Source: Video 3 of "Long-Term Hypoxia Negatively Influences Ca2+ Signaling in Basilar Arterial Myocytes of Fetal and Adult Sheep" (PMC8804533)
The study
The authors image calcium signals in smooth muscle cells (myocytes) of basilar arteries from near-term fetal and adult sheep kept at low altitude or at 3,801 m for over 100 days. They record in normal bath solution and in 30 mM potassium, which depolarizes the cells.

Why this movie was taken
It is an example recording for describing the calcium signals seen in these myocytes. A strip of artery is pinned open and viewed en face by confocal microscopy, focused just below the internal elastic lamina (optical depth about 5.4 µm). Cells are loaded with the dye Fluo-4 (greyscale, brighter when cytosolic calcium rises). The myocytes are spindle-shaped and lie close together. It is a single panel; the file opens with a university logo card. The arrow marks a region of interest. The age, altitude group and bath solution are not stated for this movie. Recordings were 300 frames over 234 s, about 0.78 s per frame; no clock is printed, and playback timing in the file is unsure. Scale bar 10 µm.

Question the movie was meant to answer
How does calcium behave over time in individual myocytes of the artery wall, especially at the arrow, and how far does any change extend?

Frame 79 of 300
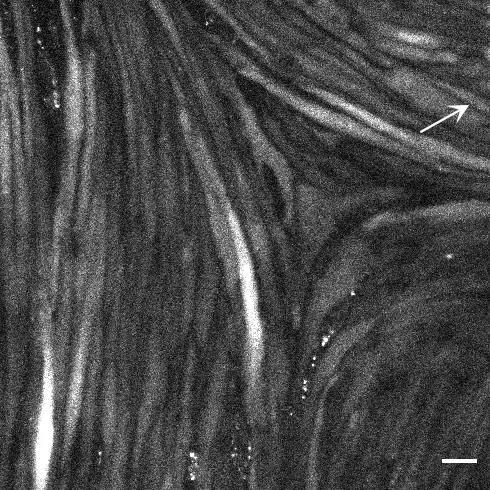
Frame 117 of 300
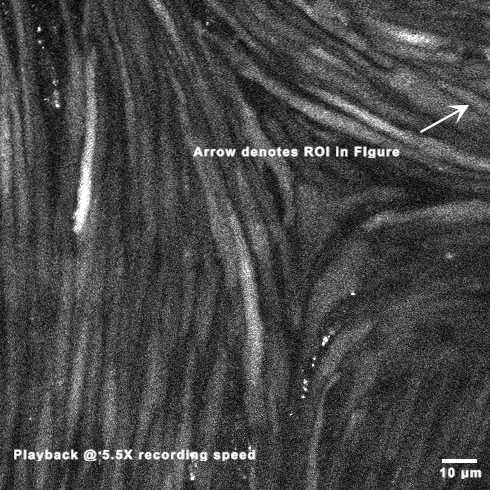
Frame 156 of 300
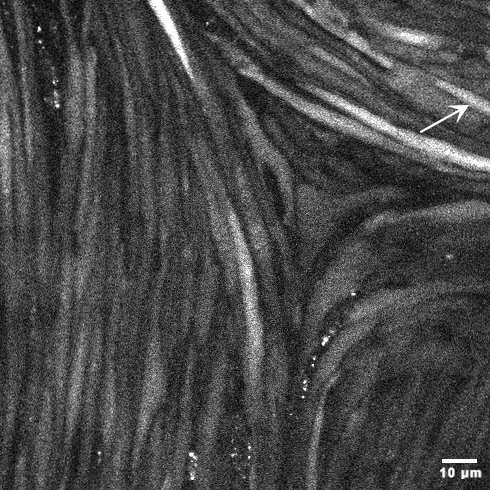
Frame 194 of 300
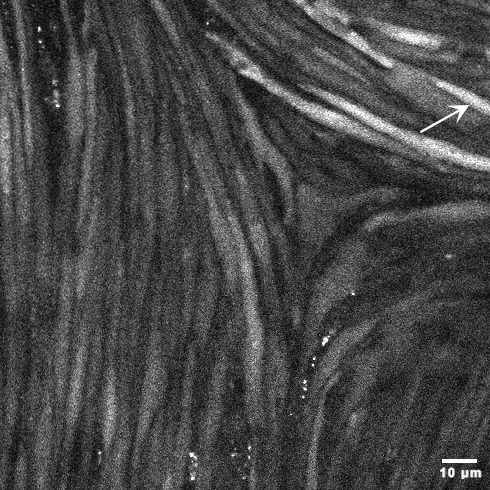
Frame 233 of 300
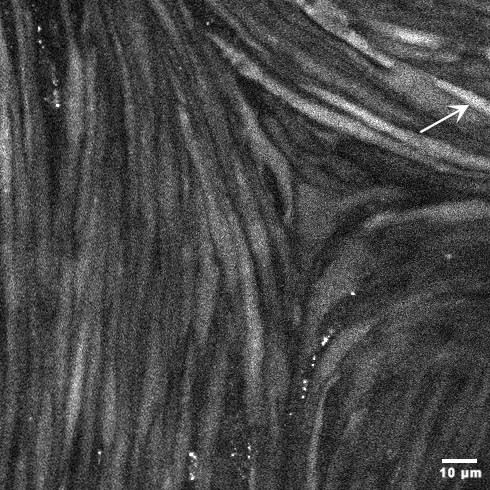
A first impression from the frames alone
Possible end-to-end hand-off between in-line myocytes, although side-by-side neighbours do not follow. Seen: the lowest cell is bright at 79-103. The upper cell then rises (103-117), strongest and earliest at the lower tip, which faces the lower cells. Later another lower cell sends calcium upward (246-271) until its upper stretch lies close to that same tip, and the upper cell brightens again by 291-300. The notes tested spread mainly into flanking cells. Established: gap junctions can couple smooth muscle electrically or chemically. Inference: coupling may be stronger at tapered ends than along the sides. Against it: only two sequences, a gap or offset between the first pair, and a second upper-cell rise that looks spread along its length.

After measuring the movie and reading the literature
Artery muscle cells firing in turn, link unproven
In one depolarized fetal sheep artery, three muscle cells lying roughly in a row brighten with calcium at different times, but neither of the two supposed hand-offs between them held up when measured, so separate firing is the simpler reading.

The missing tests come first: contact between the cell tips, gap-junction block and connexin staining cannot be done from this movie, and neither claimed hand-off enters the automated pair test, because one cell was already bright and the other rise was below threshold.

What is seen is real. All three cells fire. The lowest falls to half near frame 101. The upper cell's main rise starts at its lower end and climbs at about 8 µm/s; a second lower cell sends a similar wave upward at about 7 µm/s.

The link is not shown in 0 of 2 cases. For the first, the lower cell's onset was never filmed, its top lies about 19 µm from the upper cell's tip, and the strip between does not brighten. For the second, the upper cell's late rise is small, truncated and directionless, while three other onsets occur elsewhere at that moment. The upper cell also brightens slightly with both lower cells quiet, and a lateral neighbour was active with the lowest cell. A lower cell had been active before 69% of random moments, so the order is expected.

Across the field, 6 of 22 in-line pairs start within about 20 s, against 5.9 by shuffling; with close tips, 2 of 8 against 2.2. Power is modest: 0.50 if 30% of pairs were driven. One event could be scored for polarity, and it faced the earlier cell, which favours the first reader.

A second result also goes against simple independence. In Video 1, segments on one line fire together: 21 of 32 event pairs are highly correlated, against 0 of 21 offset pairs and 8 of 130 flank pairs. Many such pairs face each other across a fold, and the delays match waves within a cell, so one myocyte hidden by a fold is the simpler reading. The direction of the following wave is mixed, 2 toward and 4 away with 6 flat, which clearly supports neither reading. Fig 6A shows a similar in-line group.

I therefore favour unlinked within-cell waves for these three cells, at about 78%. The source authors suggest depolarized oscillations do not propagate between cells, while saying they had not explored it deeply, and later repeat that myocytes oscillate independently. Intercellular waves reported elsewhere are far faster. What remains open is whether the one-line segments in Video 1 are one cell or two.

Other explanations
(1) Tip-to-tip electrical or chemical hand-off, about 12%. For: U's first-rise polarity; L2 lies beside U; one-line synchrony in Video 1. Against: 0 of 2 hand-offs verified; 19 µm gap; null pair tests here. In Video 1, offset tips are null, 0 of 21, and followers start at the facing end in 2, at the far end in 4, and without direction in 6 of 12. A wider polarity test gave 4 toward and 12 away (p = 0.08).
(2) For Video 1 only: one myocyte split by a fold or by the segmentation. For: matching traces, implied speeds mostly 4.5-15 µm/s, similar to within-cell waves here, and at least one pair (r = 0.98, tips 1 µm apart) is a fragment. Against: the mixed follower polarity is not what one travelling wave predicts. Favoured but not proved; no z-data. Pairs share cells, so p-values are optimistic.
(3) Shared slow drive, about 8%. For: A, C and weakly L2 are up together at the start. Against: flank and lateral pairs are not clustered.
(4) Focus or movement, about 2%. Against: at most 0.6 px drift and ordered wavefronts.

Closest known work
Nearest: PMC8804533 (source; opened). Same tissue and movie; suggests that oscillations do not pass between cells. Differs: no in-line versus lateral test. Left as new: only the geometry-split timing, which is null here and ambiguous in Video 1.
PMC11573761 (opened): same group, fetal sheep middle cerebral artery; says pulmonary and basilar myocytes oscillate independently. Same conclusion, other vessel.
PMC6169741 (opened): rat mesenteric artery, gap-junction calcium spread at 158 µm/s. Differs: evoked and far faster.
PMC4978975 (opened): cultured smooth muscle cells in a line, depolarization conducted at about 98 cells/s. Same end-to-end geometry, far faster.
PMC4188025 (opened): mouse ear arterioles; mentions asynchronous propagating waves in individual cells of isolated arteries, the kind U and L2 resemble.

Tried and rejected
First pair test: in-line p = 0.006 here and 0.0065 in Video 2. Here the event list contained caption fragments sharing one onset; after masking overlays and dropping near-coincident fragments both results vanished. Broad in-line pairs in Video 1: 19 vs 15.8, 56 vs 45.1 (p = 0.036), 103 vs 95.8 over three windows. I first set this aside; stricter pairs gave 17 of 53 vs 7.9 (p = 0.001 at about 8 s, but p = 0.15 at about 20 s), so it is now reported as evidence against simple independence. It comes from one-line pairs only. Captions, drift, brightness and duplicates were checked. Paths, masks and cut-offs were chosen by hand and several windows were tried.

